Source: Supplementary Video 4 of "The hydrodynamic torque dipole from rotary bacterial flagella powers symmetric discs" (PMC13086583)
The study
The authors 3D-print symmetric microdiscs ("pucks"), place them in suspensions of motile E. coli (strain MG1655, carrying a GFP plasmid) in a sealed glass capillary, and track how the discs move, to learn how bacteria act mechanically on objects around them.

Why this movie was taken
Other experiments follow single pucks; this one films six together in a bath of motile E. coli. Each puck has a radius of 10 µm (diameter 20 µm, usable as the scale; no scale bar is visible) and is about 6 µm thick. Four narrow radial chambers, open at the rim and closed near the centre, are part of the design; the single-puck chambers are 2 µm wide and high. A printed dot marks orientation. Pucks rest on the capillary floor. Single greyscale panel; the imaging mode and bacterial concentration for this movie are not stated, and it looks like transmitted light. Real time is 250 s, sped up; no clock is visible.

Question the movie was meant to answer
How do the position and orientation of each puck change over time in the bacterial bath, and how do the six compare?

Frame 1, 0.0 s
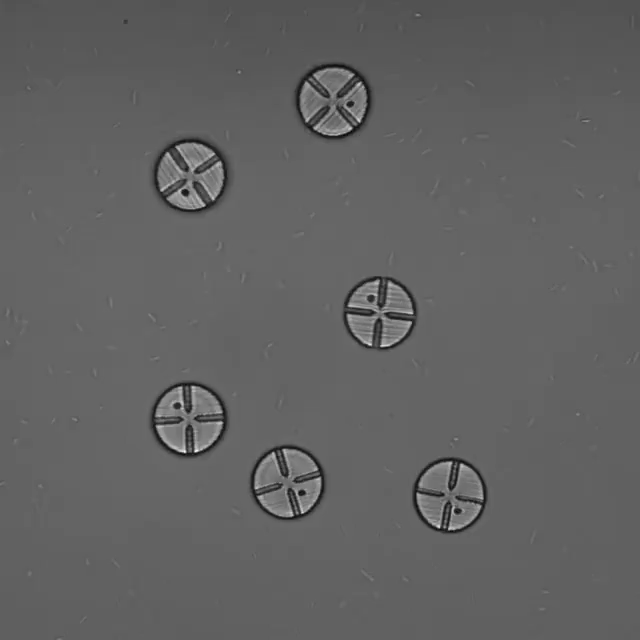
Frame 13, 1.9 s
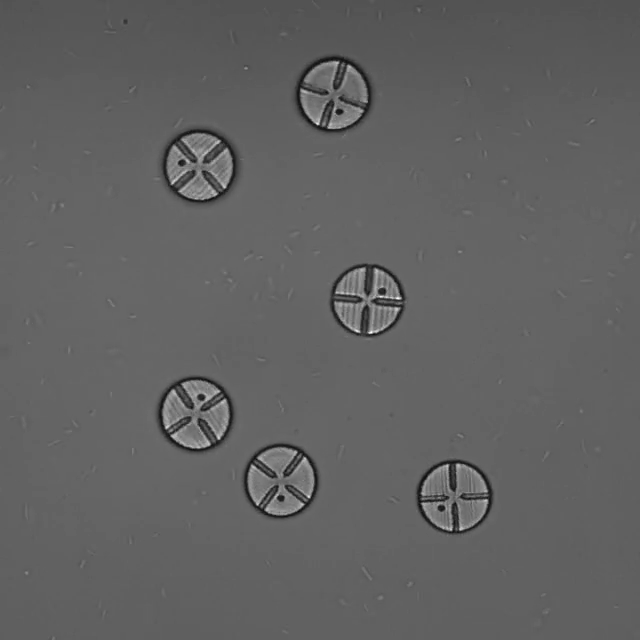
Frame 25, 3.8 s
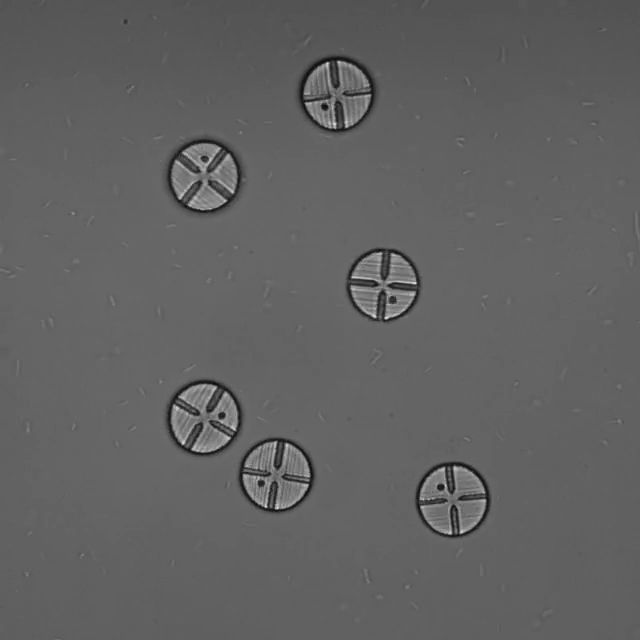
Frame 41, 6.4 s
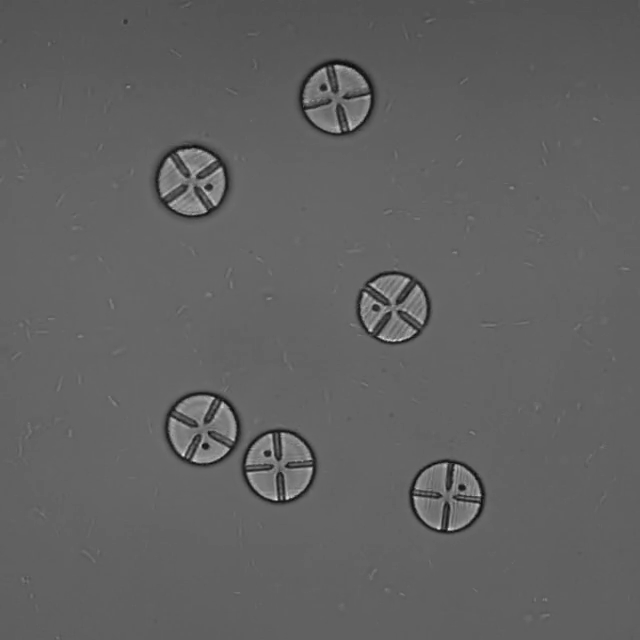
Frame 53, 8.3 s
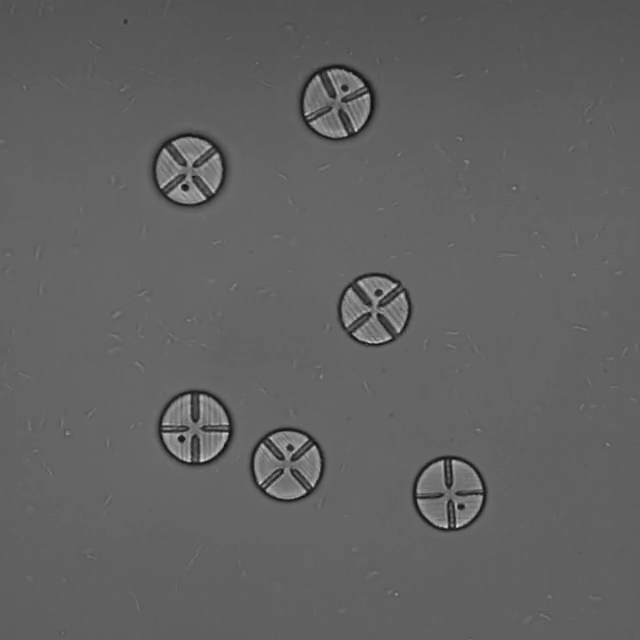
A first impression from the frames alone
Two neighbouring co-rotating pucks never orbit each other, as if each spinner were torque-free overall. Seen: the pair spends the movie with gaps of about 0 to 22 µm, both spinning clockwise 18 to 19 times, yet the line joining their centres only wobbles between roughly 15° and 45° below horizontal and ends within a few degrees of its start. Established: two discs turned by an outside torque (magnetic rotors, for example) stir the fluid and sweep each other round in their spin sense. A rough unbounded estimate at this size, speed and spacing is a few hundredths of a radian per second, which would add up to more than one mutual turn in 250 s. Inference: a swimmer exerts no net torque on the fluid, so puck plus cells should make only a short-ranged swirl. Floor screening would also weaken it. This would be a basic difference between bacteria-driven and field-driven spinners.

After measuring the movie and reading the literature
Two spinning discs barely circle each other
In the only close pair filmed, two bacteria-powered discs each spun about 18 times without circling one another, but because they lie almost on the glass, which smothers the swirl they make, this one pair cannot show that bacterial drive differs from drive by an outside field.

Bacteria trapped in the chambers of these plastic discs turn them steadily clockwise. The first reader noticed that the closest two, though both spinning, never swing round each other, and suggested that a bacteria-driven spinner, torque-free as a whole, makes only a short-ranged swirl.

The observation holds for the one close pair in the one movie that has any. The discs made 17.9 and 18.7 clockwise turns at gaps of 0.2 to 22 um, while the line joining them started at 32.8 and ended at 32.1 degrees. Most of its wobble is each disc running in a small circle once per spin; with that smoothed away the net turn is about 3 degrees by 235 s. One correction: in contact during the last 8 s the left disc almost stops spinning.

The cause is untested. There is no matched field-driven pair, no second close pair (the other movies opened show single discs), and bacteria failed as flow tracers.

What can be tested is the comparison. In open fluid, driven discs would have swept round about 485 degrees, plainly excluded. But these discs lie on glass. Thermal rotation measured in the paper (Supp. Fig. S4) fits a lubricating gap of about 0.3 to 0.5 um. A model of two driven discs over a floor orbits 7 to 10 times more slowly at 25 um separation, about 26 to 61 degrees over the movie depending on gap and method. Random drift adds 9 to 19 degrees of uncertainty.

Even so, the pair turned less than predicted: a ratio of 0.13, interval -0.37 to 0.78, at 0.4 um, and lower at 0.6 um. Only at 0.3 um does the interval reach 1. An orbit added artificially was recovered. This goes against screening as the whole story, but it is one pair, picked after looking.

Being torque-free would not by itself explain the shortfall. In the model, placing the counter-torque beneath the disc left orbiting at 0.69 to 1.12 of the driven value at gaps of 0.4 to 1 um once the grid was fine enough; only a reaction outside the rim, above the lower face, cut or reversed it. Flagella protruding from chambers might do this, but nothing here shows it.

The paper plots these spins (Fig. 4f) and, in what I read, does not discuss mutual motion. The nearest work, optically driven spheres near a wall, do orbit when close, with screened swirl. The physics is known; bacteria-driven discs remain an open case.

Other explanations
1. Torque-free drive cancels the swirl (first reader). For: the paper states cells are torque-free; residual under-orbiting. Against: near a floor the outside flow is set mainly by the moving rim and top. With the counter-torque placed on fluid under the puck, orbit per spin is 0.88-1.12 of driven at 1.0 um gap, 0.69-1.04 at 0.6 um and 0.78-1.07 at 0.4 um (finer grid; a coarse-grid 0.20 at 0.6 um in a check became 1.04). Only a reaction outside the rim, 1 um above the disc's lower face, cut or reversed it (-1.12 to 0.18); whether flagella or cells act there was not seen. The model has no chambers. About 15%. 2. Forces from bacteria in the gap, or body-fixed propulsion (the circling), opposing orbiting at close approach. For: puck 0 circles at 3.25 um, and an early regression was negative, -0.40 [-0.81, -0.11] for the pair. Against: 14-s blocks give -0.03 to -0.09 with intervals spanning zero. Untested directly. About 15%. 3. Pucks stuck, or tracking error. Against: both pucks' smoothed positions move about 17 um. About 1%. Remainder: unknown.

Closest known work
PMC10336088 (opened; Modin et al. 2023, optically driven micro-rotors near a wall) is nearest. Same: free, asynchronous, co-rotating particles over a no-slip wall; swirl screened so that it falls as 1/r^4. Differs: externally torqued spheres of a few um, which do orbit for 20-30 s when close and slow by up to 35%; radiation pressure lifts them, whereas these are 20-um-wide discs at a sub-um gap. Left as new: one non-orbiting pair of bacteria-driven discs. PMC11951154 (opened in passages): substrate-bound metarotors; passages concern torque, substrate drag and stirring of beads, not pair orbits. PMC7614617 (abstract only): flow induced by rotating magnetic helices in bulk and near walls. PMC13086583 (source, opened): spin only. In my ten searches no paper reported pair orbiting, or its absence, in bacteria-driven discs.

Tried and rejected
Six-body regression on predicted floor-screened swirl (0.3 um): beta -0.24 [-0.55, 0.03] of full advection for all pucks, -0.40 [-0.81, -0.11] for the pair; against open-fluid swirl -0.01 and -0.07. Both count against normal driven coupling; not kept as reversed orbiting because the shorter-block test with injection control spans zero. Bacteria as flow tracers: ring correlation recovers the spin inside the disc (18.5-19.5 deg per step) but outside peaks at about zero shift; static texture or compression dominates and only 1 frame in 3 is available, so uninformative. Group rotation about the centroid: mixed signs, -14.7 to +12.6 deg. Mean orbit rate against distance: no trend, -0.0028 to +0.0040 rad/s.

